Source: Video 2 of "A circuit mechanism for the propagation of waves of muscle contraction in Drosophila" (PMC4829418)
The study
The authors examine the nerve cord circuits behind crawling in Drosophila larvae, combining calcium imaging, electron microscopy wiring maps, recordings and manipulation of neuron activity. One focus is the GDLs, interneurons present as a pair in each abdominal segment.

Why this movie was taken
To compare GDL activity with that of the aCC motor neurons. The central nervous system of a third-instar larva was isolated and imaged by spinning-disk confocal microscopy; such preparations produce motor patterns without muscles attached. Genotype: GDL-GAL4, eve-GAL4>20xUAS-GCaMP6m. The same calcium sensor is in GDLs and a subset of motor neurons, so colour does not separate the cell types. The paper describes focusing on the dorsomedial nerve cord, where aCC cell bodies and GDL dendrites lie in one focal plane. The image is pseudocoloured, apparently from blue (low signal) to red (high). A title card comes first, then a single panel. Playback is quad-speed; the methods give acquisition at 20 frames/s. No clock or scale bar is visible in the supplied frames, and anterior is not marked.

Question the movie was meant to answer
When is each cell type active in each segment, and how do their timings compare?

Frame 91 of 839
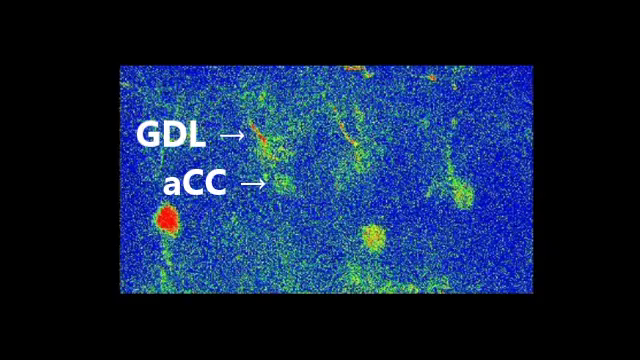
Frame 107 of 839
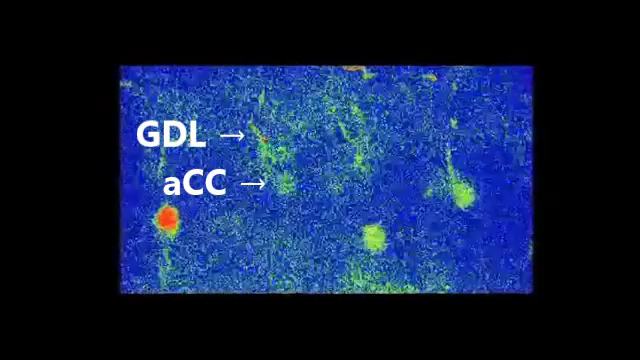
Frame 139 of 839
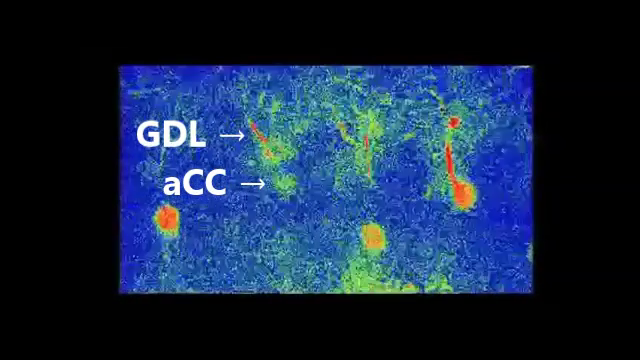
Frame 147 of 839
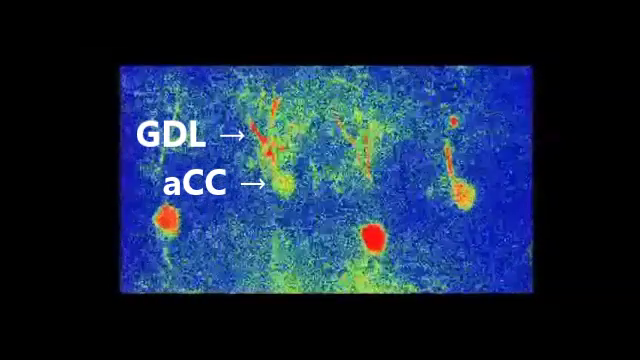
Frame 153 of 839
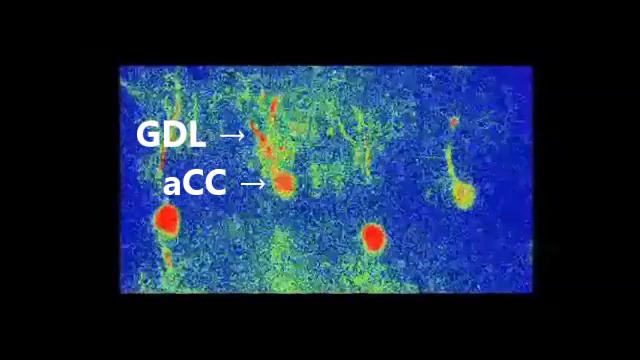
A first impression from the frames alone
A set of labelled processes seems to be active before each wave and silent after it, suggesting a preparatory state. Frames: the marginal fibre, neighbouring puncta and the side process beside the far-end soma are visible at 91-120, before wave 1. They are weak or absent through the post-wave interval (about 192-431), return at 455, recur through 575 before wave 2, and are gone from 647 to the end. In both waves another spot at the margin nearer the far end appears as the far-end soma fires (139, 593). Inference: the cord may enter a long, low-level excitable state at the wave-starting end, which the wave then resets. This offers an alternative to Note 2, which read the opening signal as decay from an earlier burst. There are only two episodes, and the first is cut off by the start of the recording.

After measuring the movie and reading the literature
Posterior nerve-cord bursts precede crawling waves
In one isolated fly-larva nerve cord, fine processes at the tail end lit up in separate bursts and a final ramp before the one wave whose whole lead-in was filmed, and were dark after both filmed waves, which fits the known 'posterior bursts' better than a new steady preparatory state.

Do fine labelled processes at the wave-starting end of this isolated cord hold a low-level active state before each forward wave, which the wave then clears? Two tests the claim needs cannot be run: the movie holds one complete interval between waves, and it ends before any re-onset after wave 2. Whether the wave resets anything is untested, and the cells are not identified.

What is seen is partly as described. The processes are dark after 2 of 2 waves; between frames 205 and 430 the far-end spot, neurite and margin puncta stay at or below 4% of their next peak. From 435-449 they return. Drift is small and mostly slow.

The returning activity is mostly a string of events. A posterior burst peaks at about 463 and falls nearly to baseline. An anterior event follows at about 495, anti-correlated with the tail end. A small posterior rise and then a ramp lead into the wave. Against this reading, the side process beside the far soma stays raised throughout. Spot and puncta follow the far motor neurite at r = 0.97-0.99, so they may be the same or a co-active cell. At the opening, GDL fibres fall, the side process is flat, and the far spot dips then rises: decay and pre-wave readings each hold for different structures.

Other movies agree in outline. In Video 1 the most posterior GDL site comes on before 6 of 6 waves and is off after each. In Video 5 posterior peaks precede 4 of 4 waves, but 2 of 6 peaks have no full wave of their own. In these records posterior activity usually comes first but does not guarantee a wave.

Figure 2B3 appears to plot this same recording, with blips aligning to frames 441 and 503. The opening decay, GDL reactivation and anterior event are thus in print, uncommented; the far-end neuron and margin processes are not. The pattern is established: posterior bursts or aborted waves, preparatory A6-A7 activity, and, nearest, posterior bursts mixed with head sweeps before forward waves.

At about 75%, this is that known sequence at the edge of a small field. What may be less ordinary is that in Video 1 the posterior GDL site is on for 41-67% of each interval, against 12-25% at mid-cord sites. Against that, it is one cord, display clipping sharpens the signal, an anterior site also has a 47% duty, and the shift test is weak. The paper ascribes extra posterior peaks in its semi-intact data to movement. Raw traces would settle it.

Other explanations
1. Sustained preparatory state reset by the wave (first reader). For: the side process; Video 1 posterior GDL on for 41-67% of each of 6 intervals and off after each. Against: the other Video 2 posterior processes return to near baseline between burst and ramp; in Video 5, 2 of 6 posterior peaks lack their own wave. Reset untested. About 0.2.
2. Decay from an earlier burst at the opening (Note 2). Supported for GDL A3 and A4 fibres; not for the side process (flat) or the far spot (rising from about 111). The earlier burst is off-record.
3. Focus, drift, bleaching or display artefact. Mostly slow drift cannot give discrete events of opposite sign at the two ends, and silence both precedes and follows the activity. Below 0.03. Bleaching or defocus may lower the floor after frame 650.
4. Out-of-focus light or other neurites of the far motor neuron. Dark gaps separate the puncta, but the r values cannot exclude it. About 0.3; compatible with the main explanation.

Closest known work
Nearest: PMC12088524 (passages opened): posterior and anterior bursts that do not propagate; 'sequences of multiple posterior bursts interspersed with head sweeps sometimes preceded forward waves'; posterior bursts reset the forward rhythm. Same sequence; differs in recording glutamatergic neurons over the whole cord. Left as new: only that GDL/eve-labelled fine processes take part, and GDL A3/A4 are already plotted in Fig 2B3.
PMC10409504 (opened): A6-A7 preparatory synchronous panneuronal activity and A31c/A26f activity between waves; different cell types.
PMC4637366 (opened): forward waves start in A7-A8/9; no wave followed 23 ± 24% of synchronous posterior activity.
PMC9018013 (opened): posterior bursts or aborted waves; posterior module initiates forward waves.
PMC4918770 (opened): SOG type 1 neurons ramp over seconds and peak at the end of forward waves; other location.
PMC11965661 (opened): non-propagating spontaneous activity.
PMC4829418: source.

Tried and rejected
Drift or focus, caption masking, bleaching and splices do not explain the bursts. A single sustained state is rejected for the far spot, far neurite and margin puncta, not for the side process. My earlier wording that posterior GDLs are on for 'most' of the interval, often with two peaks, was narrowed after a check to about half, and 3 of 6. Seconds come only from the Fig 2B3 scale bar (about 0.086 s per file frame: quiet about 21 s, return to wave about 13 s); the stated playback speed could not be reconciled without the file's frame rate. Video 1's backward and semi-intact parts were not measured.

